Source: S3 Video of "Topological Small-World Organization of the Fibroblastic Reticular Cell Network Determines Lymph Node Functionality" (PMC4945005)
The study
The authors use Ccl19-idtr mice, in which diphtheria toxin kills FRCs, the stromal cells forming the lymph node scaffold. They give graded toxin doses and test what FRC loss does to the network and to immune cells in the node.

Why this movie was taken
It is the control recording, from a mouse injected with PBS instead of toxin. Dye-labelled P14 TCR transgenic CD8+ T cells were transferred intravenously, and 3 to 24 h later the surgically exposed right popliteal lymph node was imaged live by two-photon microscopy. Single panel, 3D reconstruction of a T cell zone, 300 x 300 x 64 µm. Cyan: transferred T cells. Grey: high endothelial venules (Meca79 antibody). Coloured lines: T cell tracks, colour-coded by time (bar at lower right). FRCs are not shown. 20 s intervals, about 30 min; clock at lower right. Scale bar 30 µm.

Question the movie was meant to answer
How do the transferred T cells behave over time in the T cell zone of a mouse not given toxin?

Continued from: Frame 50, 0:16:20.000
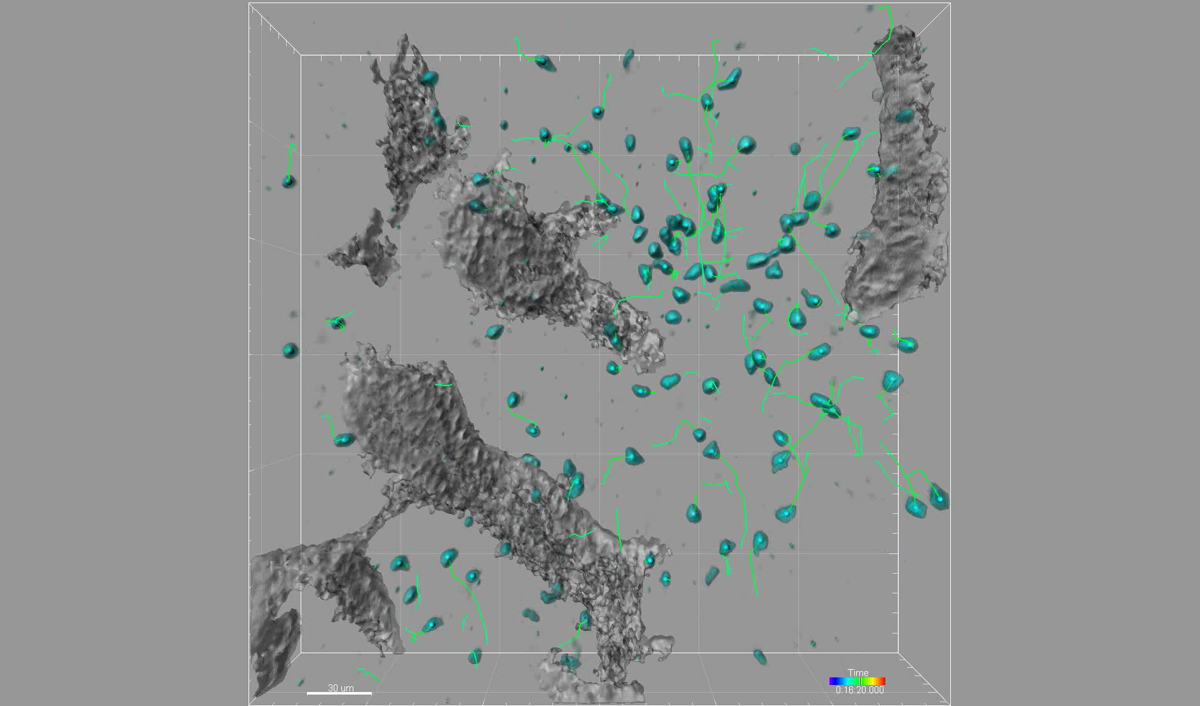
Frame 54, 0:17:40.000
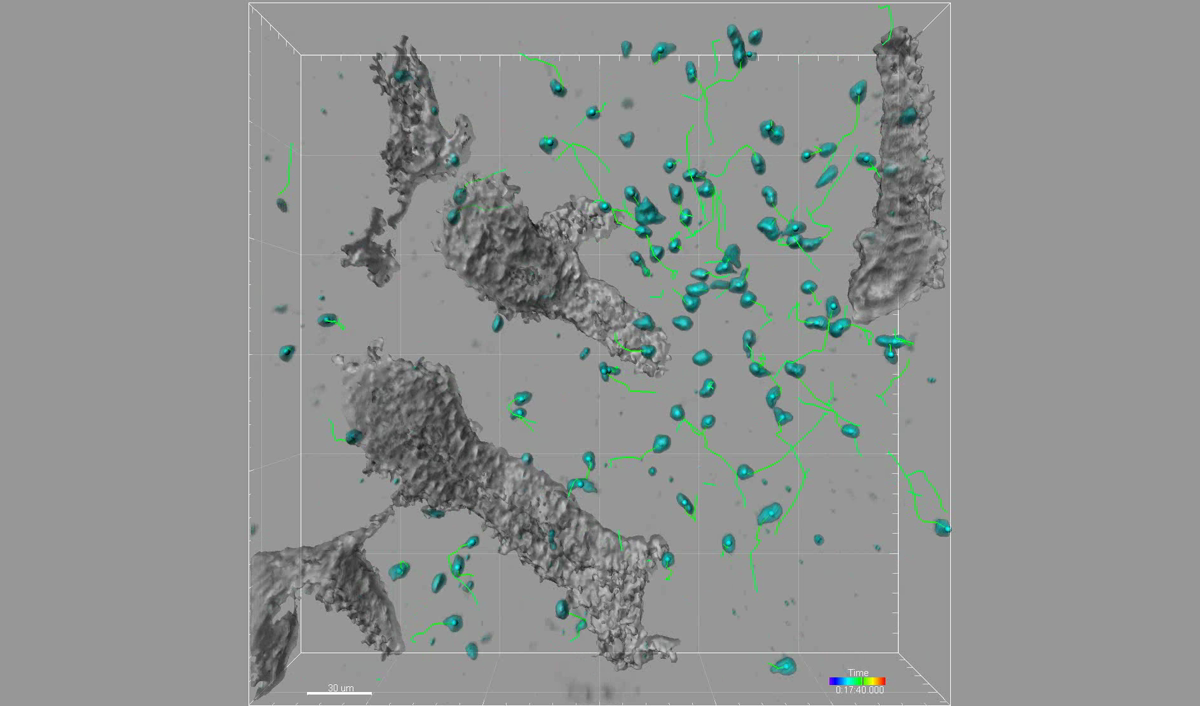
The T cells are crawling both ways around the upper venule's tip, which favours local steering over one-way flow. The cell noted there runs about 16 µm along the wall toward the vessel's end in 80 s, near 12 µm/min. Below it, another covers a similar distance the opposite way and meets a lingering cell. At the same venule's blunt end, two cells creep the same way around the wall. This suits lateral crawling, probably on perivascular stroma, better than crossing, although projection leaves depth unknown.

Beside that venule's side branch, the crowd tightens into a knot by 17:00 to 17:20, then partly loosens by 17:40. Recurrent gathering at this site strengthens the case for a local slowing point, perhaps a stromal junction or dendritic cell, without showing antigen-driven arrest.

Between the large venules, one cell hooks back about 10 µm until it nearly touches its neighbour. At the lower venule's end, the cell held since the start is lost from view by 17:00; it could lie behind or within the wall, or beyond the imaged depth. The cell now seen there is the second one, creeping up the wall. The file near the right-hand venule has broken into new groups.

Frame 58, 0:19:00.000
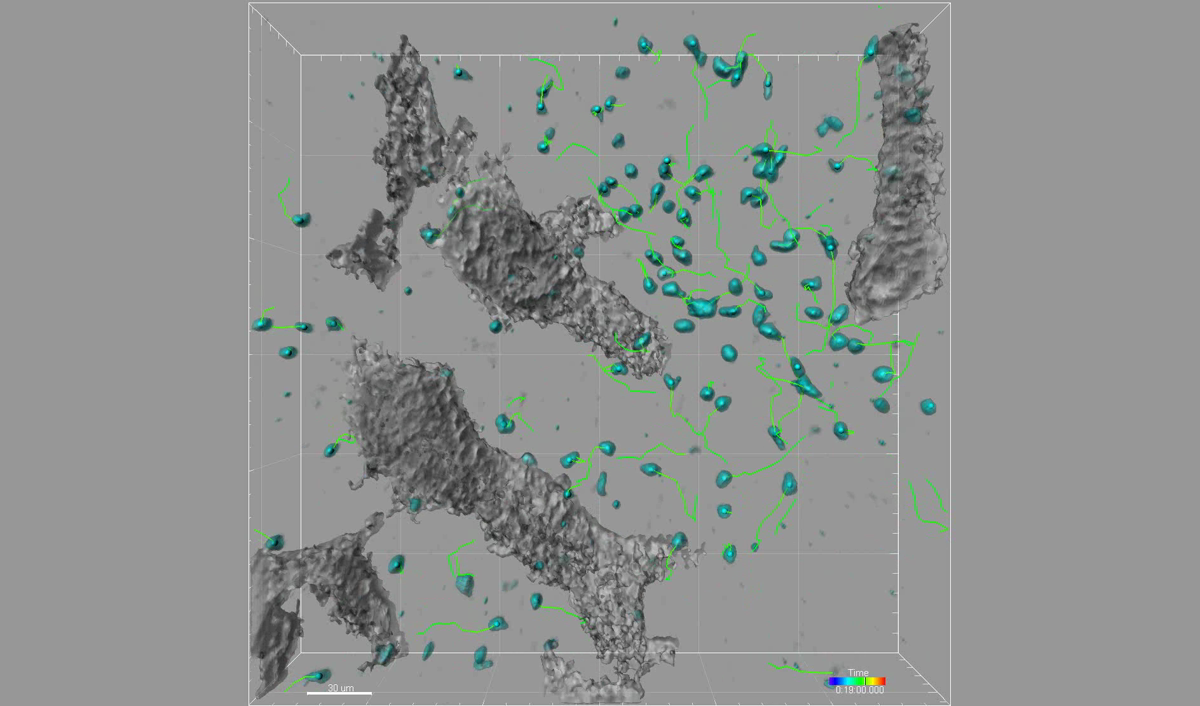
The T cells continue to crawl at baseline pace, while their meeting points move. The knot by the upper venule's side branch has come apart within 80 s, and a new one has formed between the dense region and the right-hand venule, where cells line up by 18:20 and then bunch. That site by the side branch therefore slows cells intermittently, which argues against stable antigen-driven clustering.

Beside the right-hand venule, one cell runs about 20 µm along the flank, near 16 µm/min, again suiting perivascular guidance, probably by unseen FRCs. At the upper venule's tip, the cell that had crawled along the wall now lingers, while another leaves the wall for nearby cells in the tissue. Around that venule's blunt end, the leading cell reaches the far edge while a second trails behind on much the same path.

The close pair between the large venules becomes a single outline, from overlap, contact or one leaving the imaged depth. By the lower venule's end, the newcomer creeps roughly 10 µm up past the wall. The held cell has not reappeared, so this movement says nothing about its fate.

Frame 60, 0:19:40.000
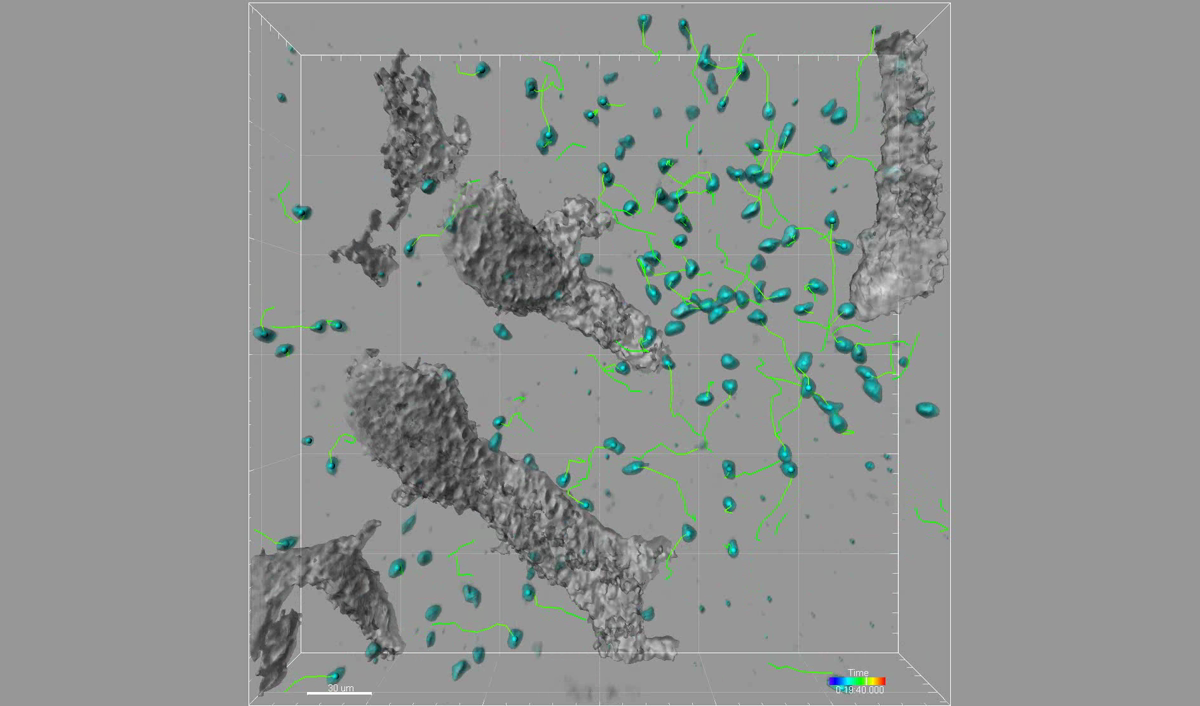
The T cells trade one gathering for another within 40 s, keeping contacts brief. The knot between the dense region and the right-hand venule has already opened by 19:20. By 19:40, separate cells fan out there, while others line up beyond the upper venule's tip and in a second file below the right-hand venule's end. Such rapid rearrangement again suits shared routes, probably along unseen FRC strands, more than antigen-driven arrest.

The single outline between the large venules elongates, then resolves into two cells, so overlap or contact explains the earlier merger; this is too fast for division. The cell beside the right-hand venule continues about 11 µm along its flank, near 17 µm/min. The cell that had rounded the upper venule's blunt end leaves it for the tissue at a similar pace, so it had been crawling past the vessel wall rather than settling there. The slow cell that came up past the lower venule's end shifts another few micrometres, leaving the wall.

Fragments of several vessels fade together, probably from a depth shift, so cells newly visible near the lower-left vessels need not be recent arrivals.

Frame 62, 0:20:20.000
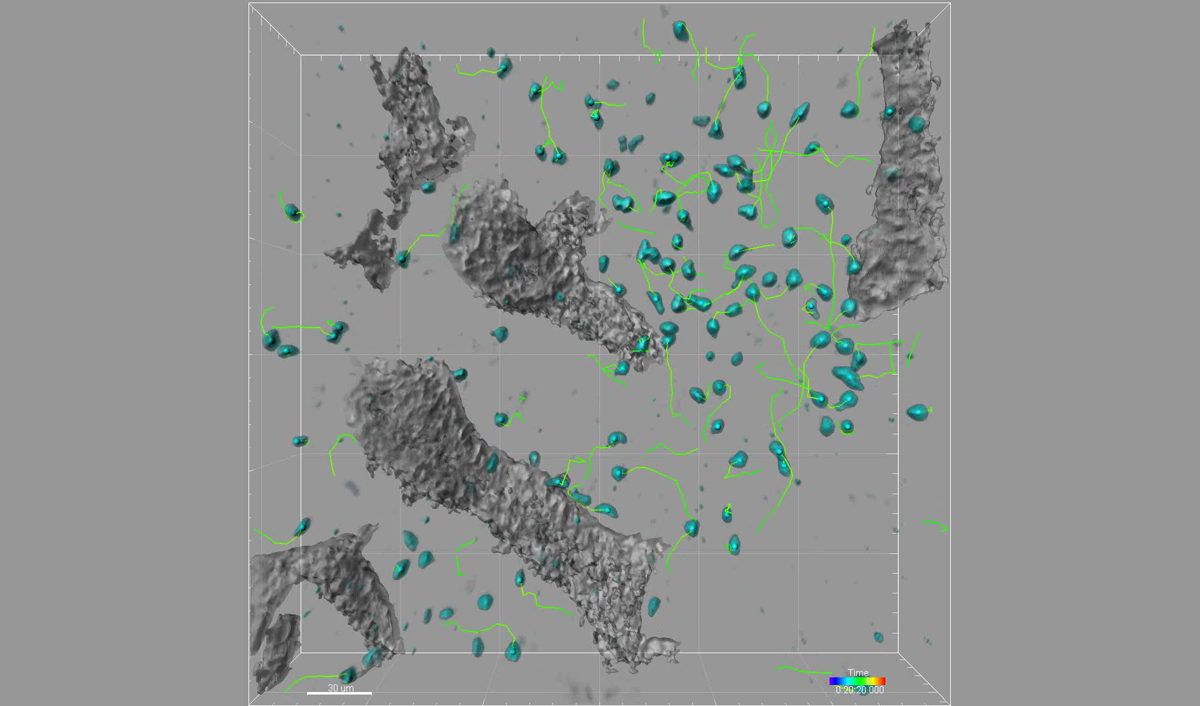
The T cells dissolve both files within 40 s, leaving in different directions, so a shared path does not give them a shared heading. Beyond the upper venule's tip, the row opens by 20:00 and is looser by 20:20. Below the right-hand venule's end, two cells bunch and then part, while another turns back toward the vessel, covering about 12 µm at near 18 µm/min. This suits individual steering on a branching scaffold, with the FRCs still unseen.

Contacts vary in duration. Three cells in the dense region stay close while shifting about 8 µm, so they are moving together or in succession rather than arrested around one partner. At the far left, members of two loose pairs draw together.

One cell moves roughly 10 µm along the lower venule's upper flank, and another reaches the right-hand venule's edge; neither shows crossing. The slow cell that left the lower venule's end shifts only about 4 µm in the tissue. A faint trace remains at the wall where the held cell was lost, so that cell may lie behind or within the wall rather than having crawled away.

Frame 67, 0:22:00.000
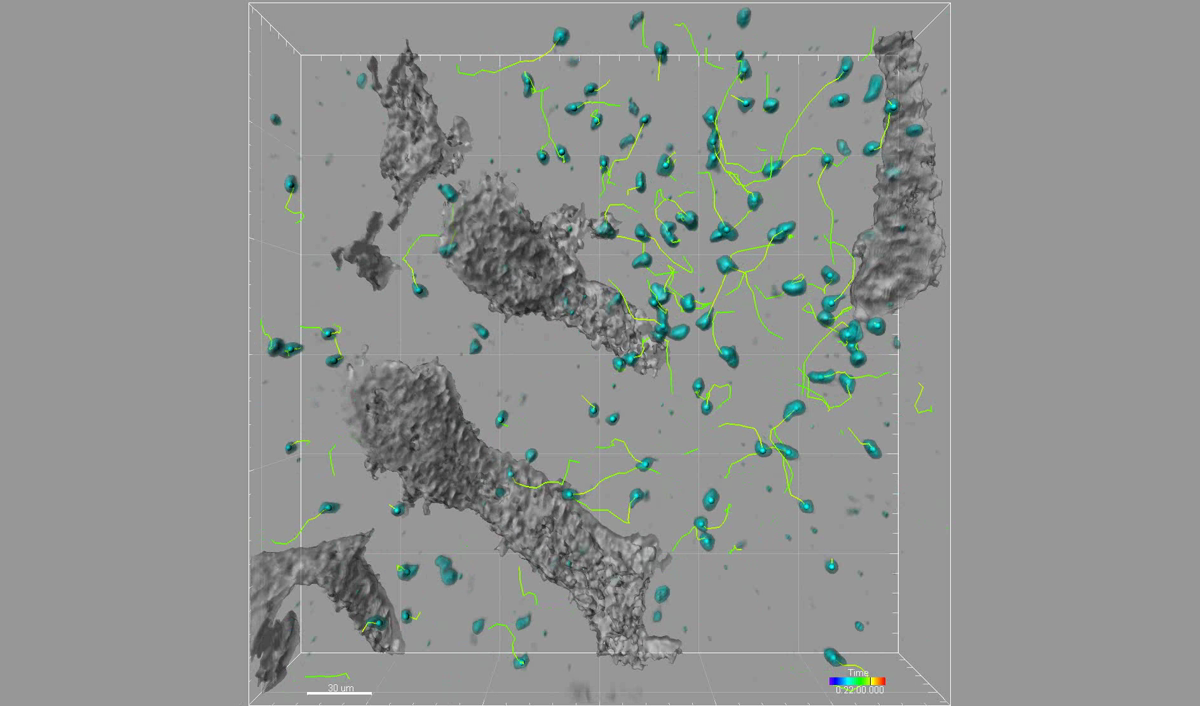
The T cells regroup again, now around the upper venule's tip, while others make persistent solitary runs. One cell crawls about 27 µm along that venule's narrow end, near 16 µm/min, as tissue cells converge on the tip and form a small crowd by 22:00. Perivascular stroma, unseen here, may funnel them there, though a dendritic cell or projection overlap remains possible.

At the tissue's upper edge, two cells run about 30 µm each in different directions, near 18 µm/min. Such persistence without a common heading suits individual steering along scaffold paths.

Traffic along the lower venule's upper flank goes both ways: one cell heads to the wall as two others move away from it, and no crossing is shown.

At the far left, one pair stays in contact while the other separates, so contact times differ even between neighbours. One member of the recently parted pair between the large venules now barely shifts. The slow cell from the lower venule's end, now clear of the wall, creeps about 8 µm and meets another.

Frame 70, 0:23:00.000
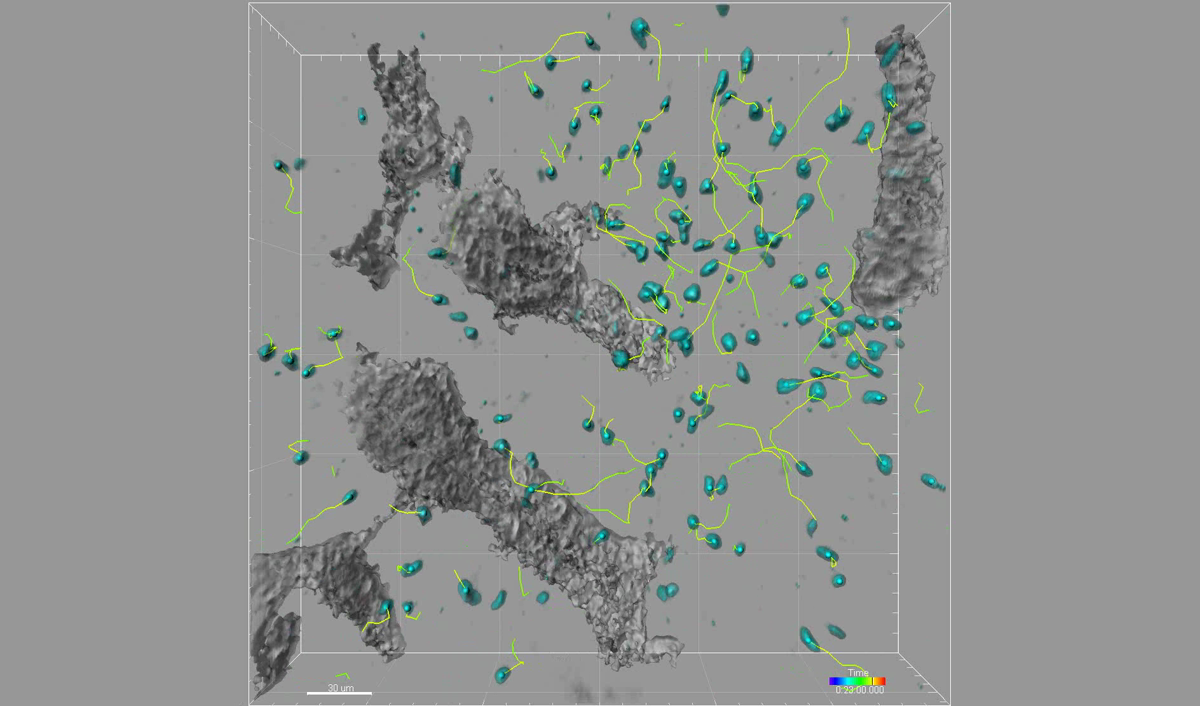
Two T cells now use the same path along the lower venule, one behind the other. The leader crawls about 13 µm up its flank while a follower covers about 17 µm in the minute, taking much of the leader's earlier route. Repeated use of one path is better evidence for fixed guidance than a momentary file, probably perivascular FRCs, though the shared depth is unproven. Along the same flank, two cells draw together as they head off into the tissue, so the route does not impose a direction.

The crowd at the upper venule's tip loosens, but a few cells remain in contact, and just above it a small group persists. At the far left, the touching pair separates without lasting arrest. One cell moves roughly 14 µm onto the right-hand venule's upper wall; crossing is not shown.

The slow cell left from the parted pair between the large venules flattens without travelling. Meca79 signal again joins the small upper vessel to the fragment below it, as at the start, so they are probably one vessel that depth or rendering separates at times.

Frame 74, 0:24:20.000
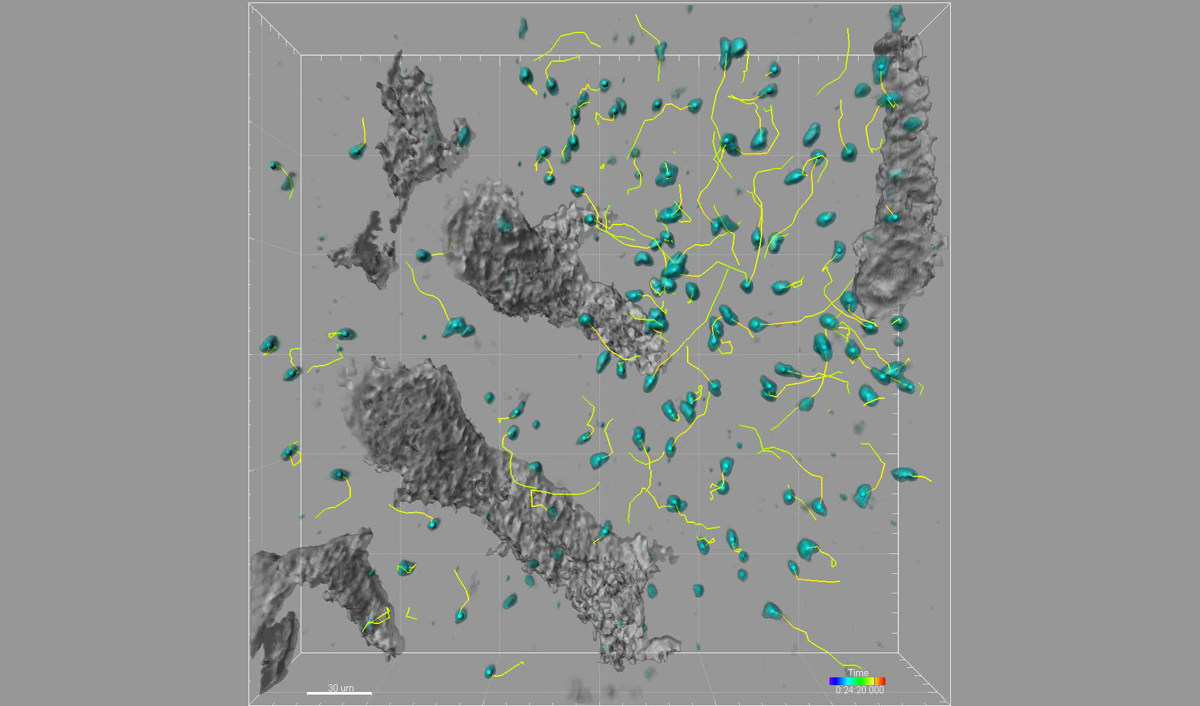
The T cells are crawling away from the upper venule's tip, so its crowd was temporary. One cell runs about 24 µm back along that venule's lower flank, near 18 µm/min, while others spread into the tissue below. Wall traffic here has gone both ways, suiting a perivascular track, probably FRC-lined, without an imposed direction. Along the small upper vessel, another cell covers about 17 µm.

Not all paths follow walls: one cell runs roughly 23 µm from near the right-hand venule toward the dense region, where cells have tightened again beside the upper venule. That supports a recurrent slowing site.

On the lower venule's flank, the leader slows as it nears the slow cell between the large venules, which shifts perhaps 7 to 9 µm. Contact may contribute, but the cause is unclear.

A cell becomes visible over the upper venule's blunt end at 24:00; entry is unproven, particularly as both Meca79-positive bridges fade with a probable depth or rendering change.

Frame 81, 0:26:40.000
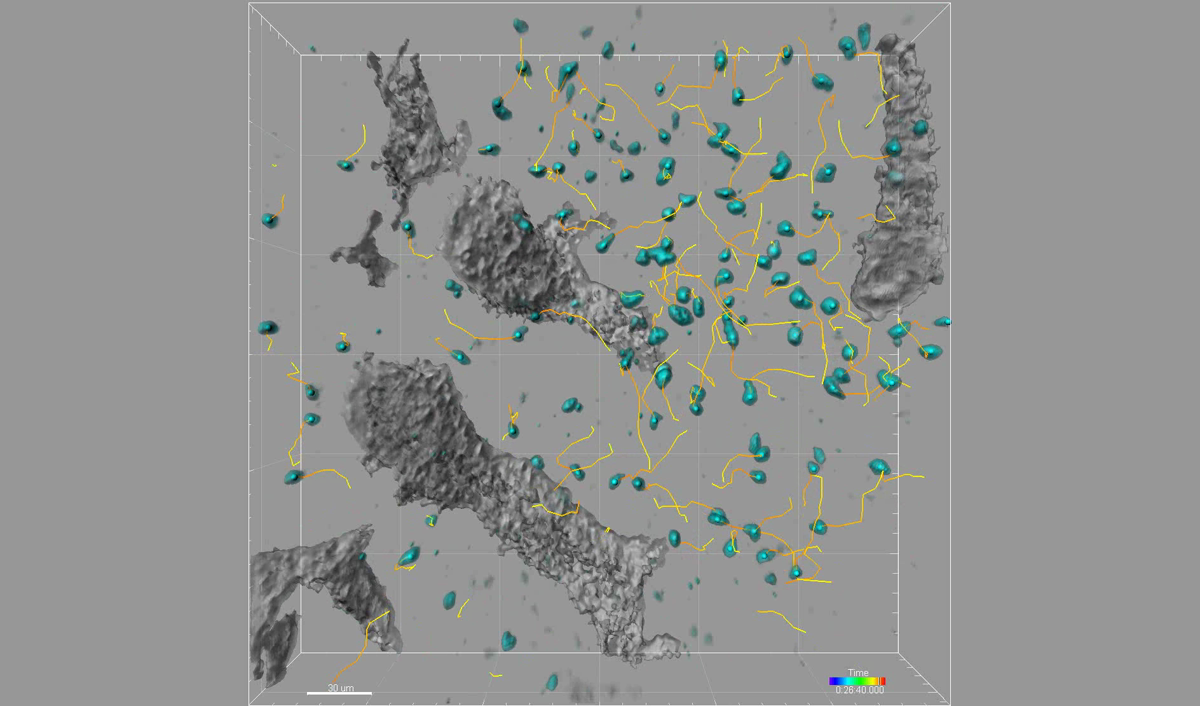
The T cells reorganise the crowd beside the upper venule without dispersing it. Its column swings into a row extending away from the venule's tip by about 25:20, opens, then gathers into two smaller knots by 26:20. The slowing site therefore keeps attracting cells while their arrangement changes, which suits a busy junction, perhaps with an unseen dendritic cell, more than fixed antigen-driven contacts.

Traffic along the upper venule's lower flank is clearly two-way. The cell running back from the tip continues about 23 µm toward the blunt end, near 10 µm/min, while another leaves a small group in the gap and approaches it at about 14 µm/min before slowing. This again favours a perivascular track, probably FRC-lined, that guides paths without setting direction.

Above the dense region, one cell changes shape but stays within a few micrometres for the full 140 s as neighbours run past. Its arrest is therefore individual, perhaps from local adhesion or a dendritic cell contact. A cell on the lower venule's upper flank also holds its place, whereas the slow cell just above it loops within about 10 µm.

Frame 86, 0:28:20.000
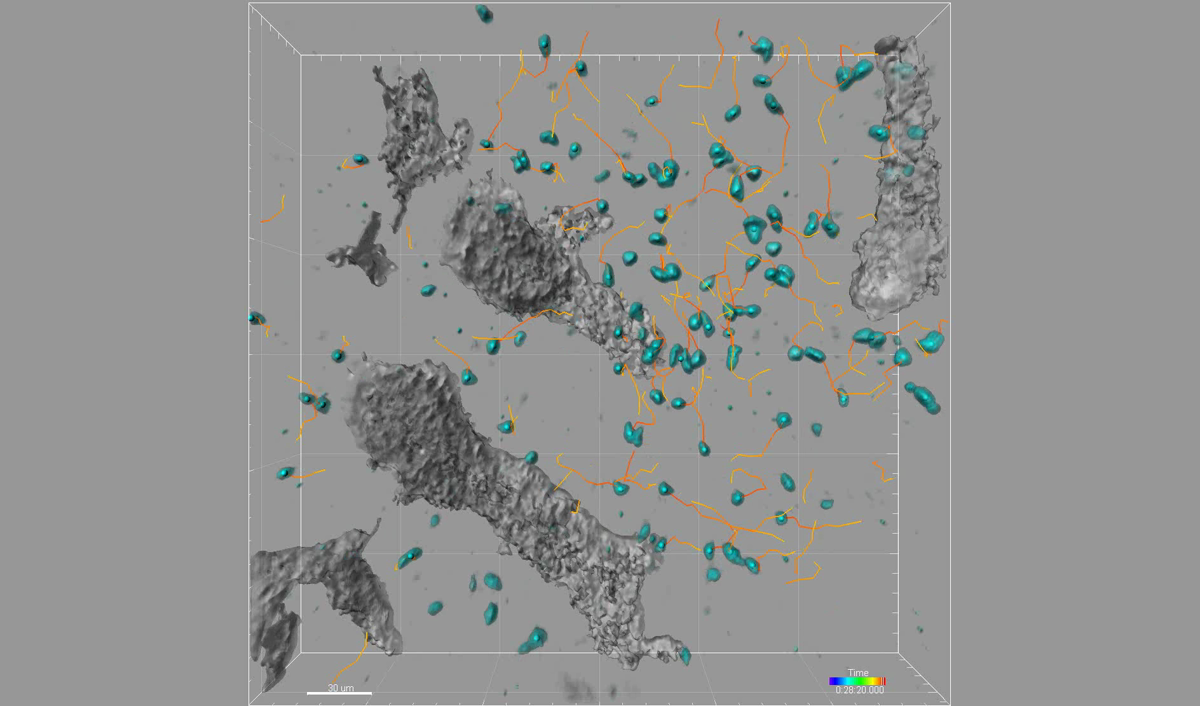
The T cells now shift their crowd from the dense region to the upper venule's tip, where it gathered earlier. The knots seen at 26:40 loosen, and several cells draw about 20 µm toward the tip, forming a row by 28:20. This recurrence suits a fixed feature, probably an FRC junction or dendritic cell, although both are unseen. From that site, another cell runs about 20 µm into the tissue below, so attraction there is not binding.

Above the dense region, the arrested cell still holds its place, but neighbours now bunch beside it, one after a run of roughly 20 µm. They may be pausing at the same local feature or merely meeting a stalled cell; one gathering cannot decide between these.

A cell beside the lower-left vessel stays put throughout, and one on the lower venule's upper flank nearly so, while two at the far left draw together. Arrest therefore remains a minority behaviour in a motile population.

